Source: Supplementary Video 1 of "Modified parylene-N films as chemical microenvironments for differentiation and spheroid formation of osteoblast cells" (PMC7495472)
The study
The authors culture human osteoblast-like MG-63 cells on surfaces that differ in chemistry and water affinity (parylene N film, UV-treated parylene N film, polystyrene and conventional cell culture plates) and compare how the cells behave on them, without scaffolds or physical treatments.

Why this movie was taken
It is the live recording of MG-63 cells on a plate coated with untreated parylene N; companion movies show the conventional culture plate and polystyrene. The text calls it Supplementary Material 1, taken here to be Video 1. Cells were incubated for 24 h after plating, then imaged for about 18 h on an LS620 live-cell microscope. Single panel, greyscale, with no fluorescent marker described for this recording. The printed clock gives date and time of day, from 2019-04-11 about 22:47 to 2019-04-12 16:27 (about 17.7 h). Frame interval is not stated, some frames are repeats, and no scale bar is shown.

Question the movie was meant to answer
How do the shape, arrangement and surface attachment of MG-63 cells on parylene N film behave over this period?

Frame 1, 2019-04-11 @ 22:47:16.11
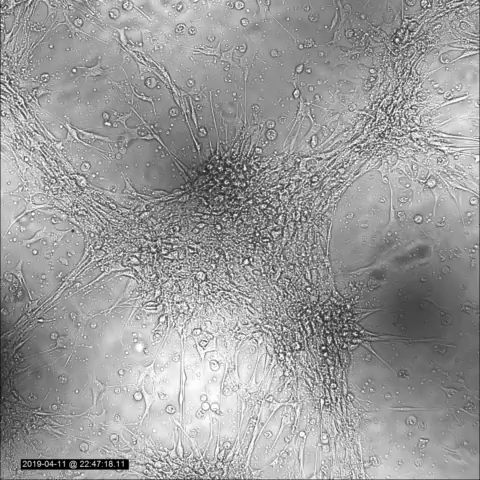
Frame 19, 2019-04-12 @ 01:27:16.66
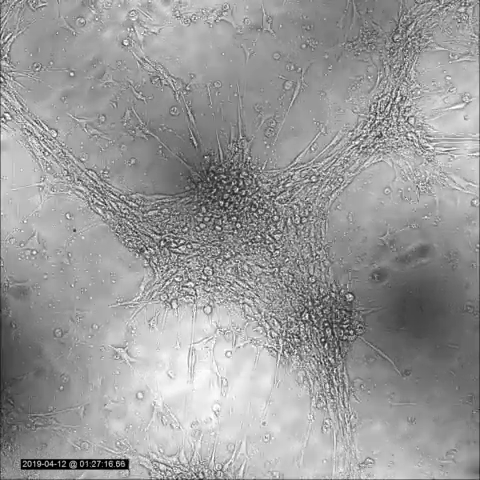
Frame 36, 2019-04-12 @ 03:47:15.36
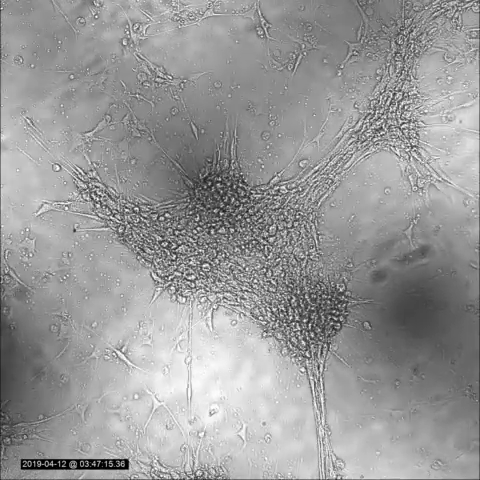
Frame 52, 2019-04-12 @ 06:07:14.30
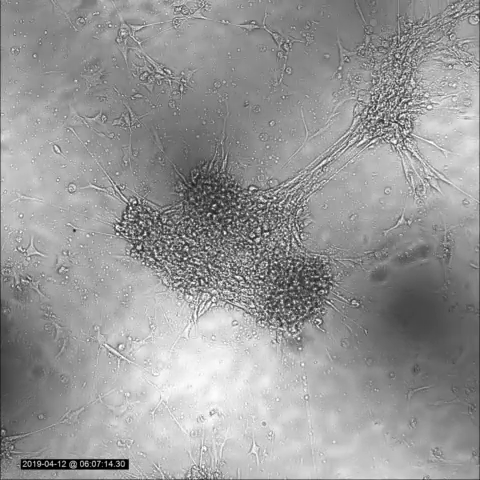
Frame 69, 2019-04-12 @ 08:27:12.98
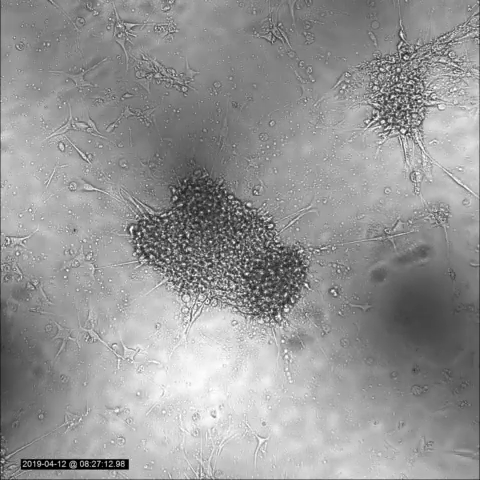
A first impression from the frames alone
Anchors fail one after another in a cascade, each with slow thinning then abrupt loss. Seen: the thin lower-left cord parts by about 00:07, the left cord is lost by about 03:27, the lower by 05:27-05:47 and the right by 07:07-07:27. Each narrows over hours and then disappears within one or two recorded steps, with the remaining cords becoming straighter or narrower. Inference: load passes to the surviving anchors, as in progressive rupture of a fibre bundle, so detachment could be a network-level mechanical instability and not a set of independent cell decisions. Independent weakening of each cord is the main alternative.

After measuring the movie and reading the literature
Cell cords fail in turn; cascade unproven
In one film of a bone-cell sheet pulling itself into a ball, four tethering cords are lost in turn over about seven hours, two by stretching then snapping and two by their ends sliding in, and the film cannot show that losing one cord speeds the loss of the others.

On parylene N, a sheet of MG-63 cells held by multicellular cords pulls itself into a compact mass. The first reader proposed that the cords fail as a cascade, load passing from each lost cord to the rest. What would decide this, cutting a cord or blocking myosin in several fields, was not done; there is one field and four cords.

The succession is real, 4 of 4. The file holds 54 distinct images 20 min apart, and drift is excluded during the events. The lower-left cord is lost about 00:07-00:47, the left 03:27-04:07, the lower 05:07-05:47 and the right by 07:07-07:27. Abrupt endings hold for two of four. The lower cord becomes a beaded residue within one step and the right parts after long necking. The left and lower-left cords slide in by their outer ends over about two hours. The two kinds differ in length as well: the right cord stretched 2.36-fold and the lower 1.59-fold before parting, whereas the left shortened to 0.72 of its length before it vanished.

Whether losses are linked cannot be told. Of six loss-survivor pairs, three show no clear response. At the sharpest event, the lower cord's loss, the right cord's extension rate moved only from about 0.16 to 0.18-0.21 per hour, in a measure that recovers an artificial extra 0.05 per hour. But three pairs show rises near a loss: the right cord starts to lengthen about when the lower-left goes, and the right and lower cords both quicken after 04:07, as the left remnant clears. A coarser measure also rises from 05:07. Self-accelerating thinning would look the same.

The likelier account is active dewetting: a contractile, weakly attached sheet draws out cords whose outer ends hold and reels in those whose ends give. Recoil of the lower lobe suggests tension. Myosin and weak adhesion as causes are inferred. Both control movies stay as monolayers; no second parylene movie exists.

The paper reports spheroid formation and attributes it to weak attachment. Its Fig. 3a shows this lower cord broad, thin and gone, without comment; Figs 2, 4, 5 and 6 show no cord analysis. The nearest paper opened, on mesothelioma nodules joined by contractile strands (PMC7675981), covers the general process. What is left is an order and two manners of cord loss in a single field: a new case of a known kind.

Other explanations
1. Load-transfer cascade, as proposed (about 22%). For: 4 of 4 cords go in sequence; right-cord extension begins about when the lower-left cord is lost; right and lower cords both speed up after 04:07, as the left remnant clears; lower-lobe recoil. Against: 3 of 6 pairs show no clear response; the left cord was already shortening from 01:27, yet right and lower cords kept an even pace until 04:07; at the one sharp loss (lower cord) the surviving right cord shows no added step, in a measure that recovers an injected 0.05 per h. Inference from geometry: radiating cords of a self-contracting sheet need not share load like parallel fibres.
2. Independent cell decisions to let go (about 12%). For: gradual end sliding in 2 of 4. Against: extension is collective along many-celled cords; lobe recoil.
3. Artefact (about 3%). Repeated frames exaggerate suddenness if frame numbers are read as time; drift excluded. The losses themselves are real.
4. Stress or cell death from imaging (about 3%). Debris remains in the tracks, but the mass stays compact and spheroids also form without live imaging.

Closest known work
Nearest: PMC7675981 (opened, passages). Mesothelioma cultures gather into nodules by myosin II-driven contractility; parallel stress-cable bundles connect adjacent nodules; modelled as a pattern-forming instability of a self-tensioned Maxwell fluid. Same: contractile sheet, strands between clusters. Differs: other cells, high-density culture, and no sequence of strand loss in the passages read. Left as new: only the order and two manners of cord loss, in four cords of one MG-63 field.
PMC7081039 (opened, passages): mesenchymal stem cells form a net-like structure, retract and aggregate into spheres that detach, recorded live. Strand loss not measured in the passage read.
PMC11378474 (opened, passages): review of active wetting and de-wetting of epithelial monolayers; general mechanism.
PMC8229788 (opened, passages): not relevant.
Necking and failure of tethered microtissues: lead from memory only; the id tried was not in the open collection and searches did not find it.

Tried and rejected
Frame-number timing (54 distinct images). First debris-spot window, redone in a check. Segmented-sheet centroid as force balance: mask jumps. Fixed-gate widths alone: motion-sensitive, so patch tracking was added. Background patch drifted on to passing cells. First left and lower strain run, few seeds and low correlation, repeated with 18-27 seed combinations; the left shortening held. My earlier wording that every cord is drawn out, and that 04:07-04:27 was event-free, is withdrawn. Lower-left strain: too noisy. Four losses are too few to test independence from intervals.

